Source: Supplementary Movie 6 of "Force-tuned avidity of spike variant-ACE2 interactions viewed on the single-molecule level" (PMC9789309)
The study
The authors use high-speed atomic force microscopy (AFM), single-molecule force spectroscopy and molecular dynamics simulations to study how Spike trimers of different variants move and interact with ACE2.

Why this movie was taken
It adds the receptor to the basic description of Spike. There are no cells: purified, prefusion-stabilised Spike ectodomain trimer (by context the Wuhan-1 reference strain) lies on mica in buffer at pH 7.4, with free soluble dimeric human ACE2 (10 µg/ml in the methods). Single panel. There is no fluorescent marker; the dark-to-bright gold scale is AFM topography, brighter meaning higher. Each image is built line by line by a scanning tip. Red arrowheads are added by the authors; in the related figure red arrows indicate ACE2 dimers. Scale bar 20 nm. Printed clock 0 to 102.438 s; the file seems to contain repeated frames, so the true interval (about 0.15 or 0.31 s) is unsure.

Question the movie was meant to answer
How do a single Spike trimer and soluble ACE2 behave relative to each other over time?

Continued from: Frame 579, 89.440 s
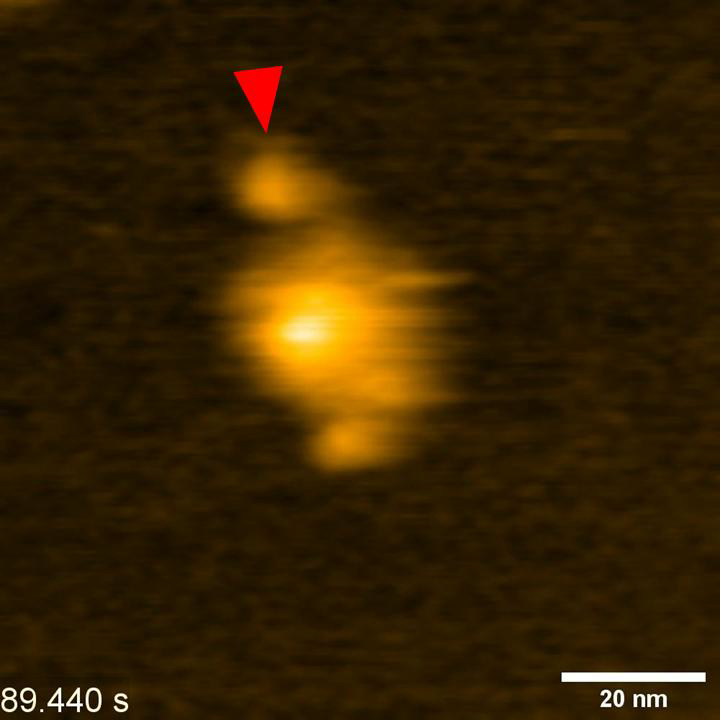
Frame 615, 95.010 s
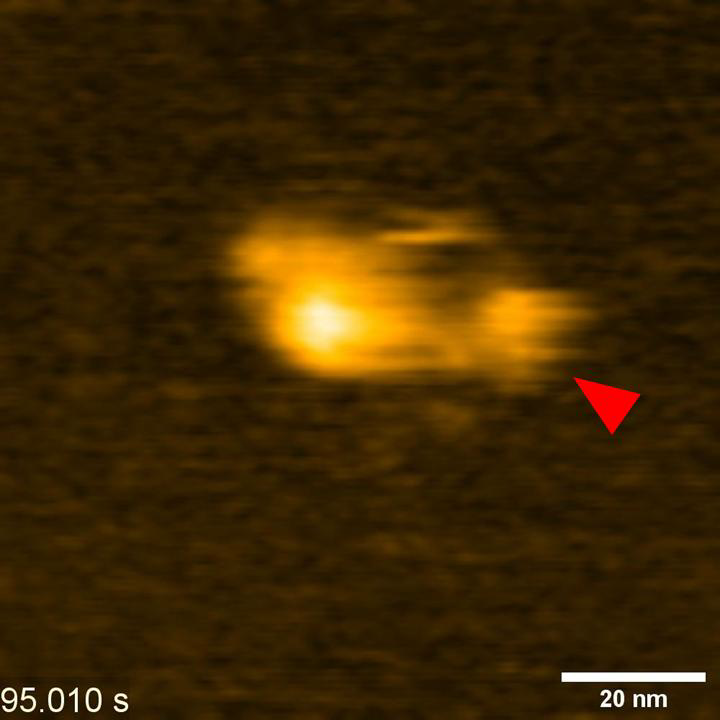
Spike may be free of ACE2 for about four seconds, then an arm, probably receptor, reaches out from its lower side and swings to the side. The upper lobe is still marked as ACE2 at 90.059 s, drawn in to about 17 nm, but from 90.368 to 94.392 s nothing is marked. The lobes then mostly lie 13–18 nm from Spike's peak, apart from faster streaks, as the S1 domains do in recordings without marked receptor. At 91.297 s three projections stand out at once, which fits a bare trimer's three S1 regions without needing three receptors. A folded-in ACE2 cannot be excluded, because it would look similar.

The lower lobe blurs into streaks at 91.297 s and re-forms, while the upper and side flanks fluctuate faster. At 94.701 s a new lower-side arm extends to about 24 nm under the second arrowhead type, which the authors probably use for arrivals. By 95.010 s a marked lobe stands about 27 nm out on the side, roughly 35° farther round, joined to Spike by a low bridge. New capture, perhaps from the mica, or a hidden receptor reaching out could explain the arm; the swing between the two images fits a flexible tether.

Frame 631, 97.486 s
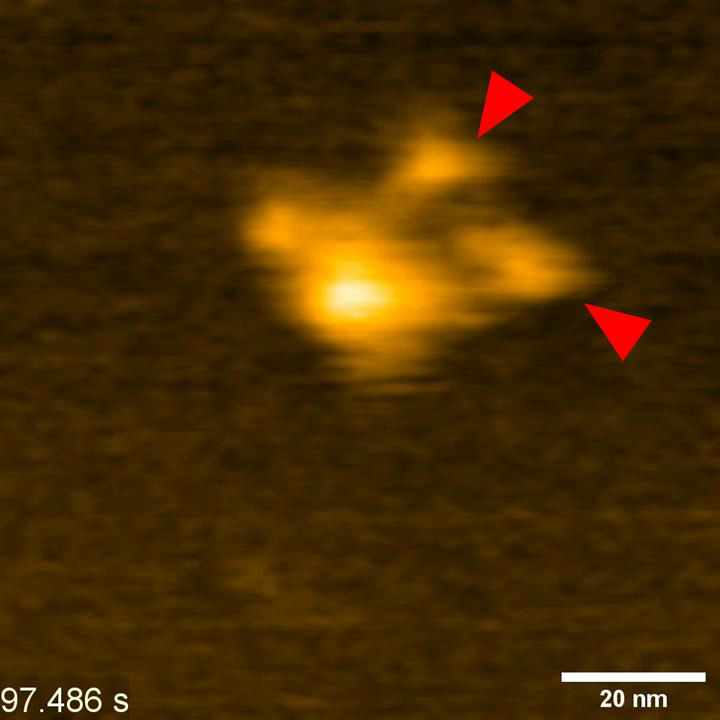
Spike probably again holds two ACE2 receptors at separate sites. The side receptor stays joined to the trimer, shortening from about 27 to 21–22 nm from Spike's peak as it tilts some 20° downward by 95.939 s. It holds that direction through 97.177 s, then swings back upward by about 30° within 0.31 s and becomes elongated, fitting pivoting on a flexible RBD tether.

The upper flank shows only shifting streaks until 96.558 s, then a compact, marked lobe about 25 nm out at 97.177 s. This could be a tethered receptor that slowed enough for the scan to resolve, but a streak about 36 nm out just beforehand leaves capture of ACE2 from the mica possible. The two marked masses then lie about 31 nm apart, too far for halves of one dimer, before approaching to 19 nm.

An unmarked lobe on a third flank stays about 12–15 nm from the peak, more like a receptor-free S1 region, though part of S2 is possible. Three occupied protomers therefore gain no support.

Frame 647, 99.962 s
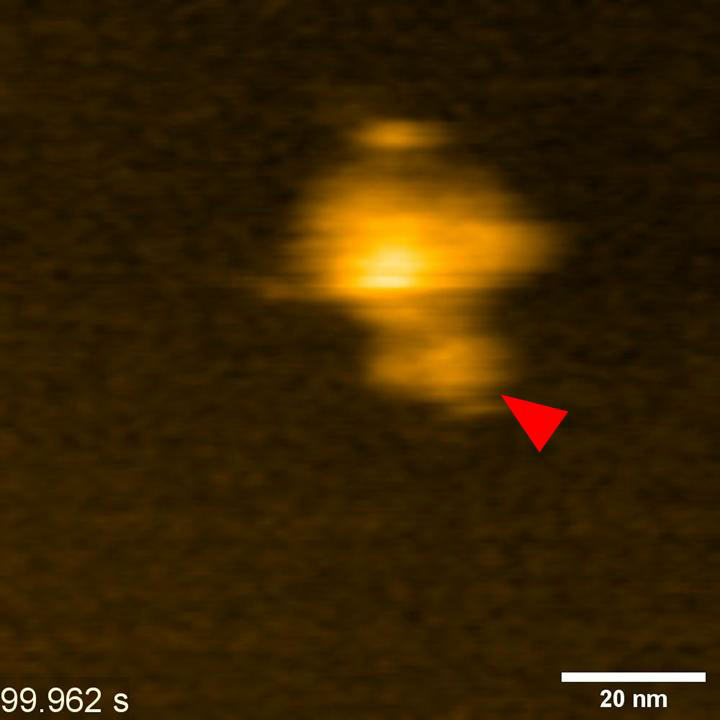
Spike probably keeps one ACE2 throughout, swinging it from the side to the lower flank, while the upper receptor folds in or leaves. The side lobe, 24 nm from Spike's peak, blurs into streaks at 97.796 s, reappears as a lower-side lobe about 20 nm out at 98.105 s, and has swung roughly 60° in all by 98.415 s. The imaged intermediate position favours a tethered swing over exchange. At 99.034 s the arm shows two beads about 9 nm apart, fitting an ACE2 dimer or a receptor beside its S1 domain, and by 99.962 s it shortens to about 14 nm.

The marked upper lobe draws in to 18 nm, then leaves only thin streaks and a ridge from 98.724 s. A separate particle appears successively about 49, 38 and 21 nm away and is near 20 nm at 99.962 s, without a visible link. If it is one molecule, ACE2 may be approaching over the mica, or the upper receptor may have detached and returned; docking is not shown. The unmarked third lobe finally merges as a side lobe re-emerges, perhaps through S1 motion or trimer rotation.

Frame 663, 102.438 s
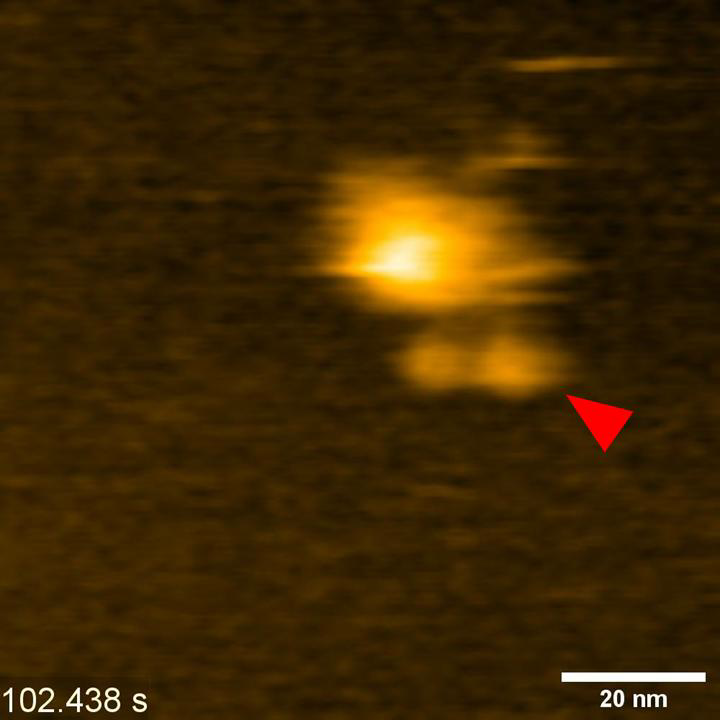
Spike probably ends the recording still holding ACE2 on its lower flank, with receptor and tether moving continually. The marked mass swings about 25° sideways at 100.272 s and back by 100.581 s, draws in from 22 to about 15 nm from Spike's peak by 101.200 s, then reaches out within 0.31 s as two beads, the farther 27 nm away. At 102.438 s it lies across, its two beads about 11 nm apart and only faintly linked to Spike. Both beads standing apart from the body favour an ACE2 dimer held by one flexible RBD; its second peptidase domain shows no lasting attachment.

The upper particle, whose docking I left open, stays 17–20 nm out, meets the side lobe by 100.890 s, loses its separate outline at 101.509 s and reappears at 102.128 s. It then gives way to streaks 22–34 nm out. Loose tethering fits, but so does ACE2 visiting over the mica, or an S1 domain hinging. Across the movie, large tethered swings and repeated arrivals and departures both have support, while the number of receptors bound at any moment stays uncertain.

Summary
Spike is a trimer whose S1 receptor-binding domains (RBDs) hinge around the S2 core. In structural work, ACE2 docks on a raised RBD. Here the prefusion-stabilised trimer stays assembled while its outer masses swing, fold in and reach out. At first this needs no receptor: in other recordings from the study without marked ACE2, Spike's own lobes lie mostly 12–24 nm from its peak. ACE2 is probably on Spike from about 3.4–3.7 s. It then makes excursions beyond that range, to about 31 nm at 12.998 s, swings about 70° in resolved steps by 15.165 s, and briefly closes a ring with a neighbouring lobe at 28.163 s. Particles, probably ACE2, seem to separate at 34.352 s and again from 39.923 s, and one wanders back to contact by 37.447 s. From 57.254 s masses at two sites are usually marked, so two receptors are probably bound for much of the time to 66.538 s. Three masses are marked at 64.681 and around 80–81 s, but triple occupancy is unproven. From 90.368 to 94.392 s nothing is marked and the lobes look like bare Spike; an arm then reaches out at 94.701 s. At 102.438 s a two-bead mass fitting an ACE2 dimer lies beside Spike.

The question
The movie answers partly. Spike and ACE2 probably associate for much of the 102 s, with the receptor swinging on a flexible tether rather than sitting rigidly (12.379–15.165, 94.701–97.486 s). The authors mark ACE2 in about four fifths of the images and at least two masses in nearly a third. Two other arrowhead types mostly come just before a marking begins or just after one ends, so the authors probably read repeated binding and release. The clearest separations visible in the images are at 34.352 and 39.923–40.542 s.

The movie doesn't show which RBD is used or how long any single bond lasts. ACE2 is unlabelled, and lobes within about 24 nm could be S1 with or without receptor. Fast motion blurs into streaks, a folded-in receptor can pass for one that left, and exchange between images could go unseen. One trimer on mica gives no rates or affinity.

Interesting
1. Marked arms often end in two beads 7–11 nm apart (21.664, 55.706, 102.438 s). One RBD may hold an ACE2 dimer while its second peptidase domain stays free; the ring at 28.163 s soon opened. Where the inner bead lies about 20 nm out, it could instead be the S1 domain carrying one ACE2. Moderately confident of the dimer at 102.438 s, less elsewhere. Compare monomeric ACE2, and Spike with one or several RBDs able to open.

2. Particles linger on mica and move near Spike (34.352–37.447, 40.542–43.946, 98–100 s). Surface-held ACE2 might supply Spike faster than solution does, which could explain marked losses and returns within a second. Fairly confident of the lingering; the resupply is a guess. Vary ACE2 concentration and surface charge, omit Spike, and image faster.

3. From about 55 to 88 s the lower site is marked almost continuously, while the upper and side ones come and go. Protomers may differ in RBD opening, or mica may restrict some of them. Low confidence from one trimer. Compare many trimers, other Spike orientations, and locked-down or locked-up RBD mutants.

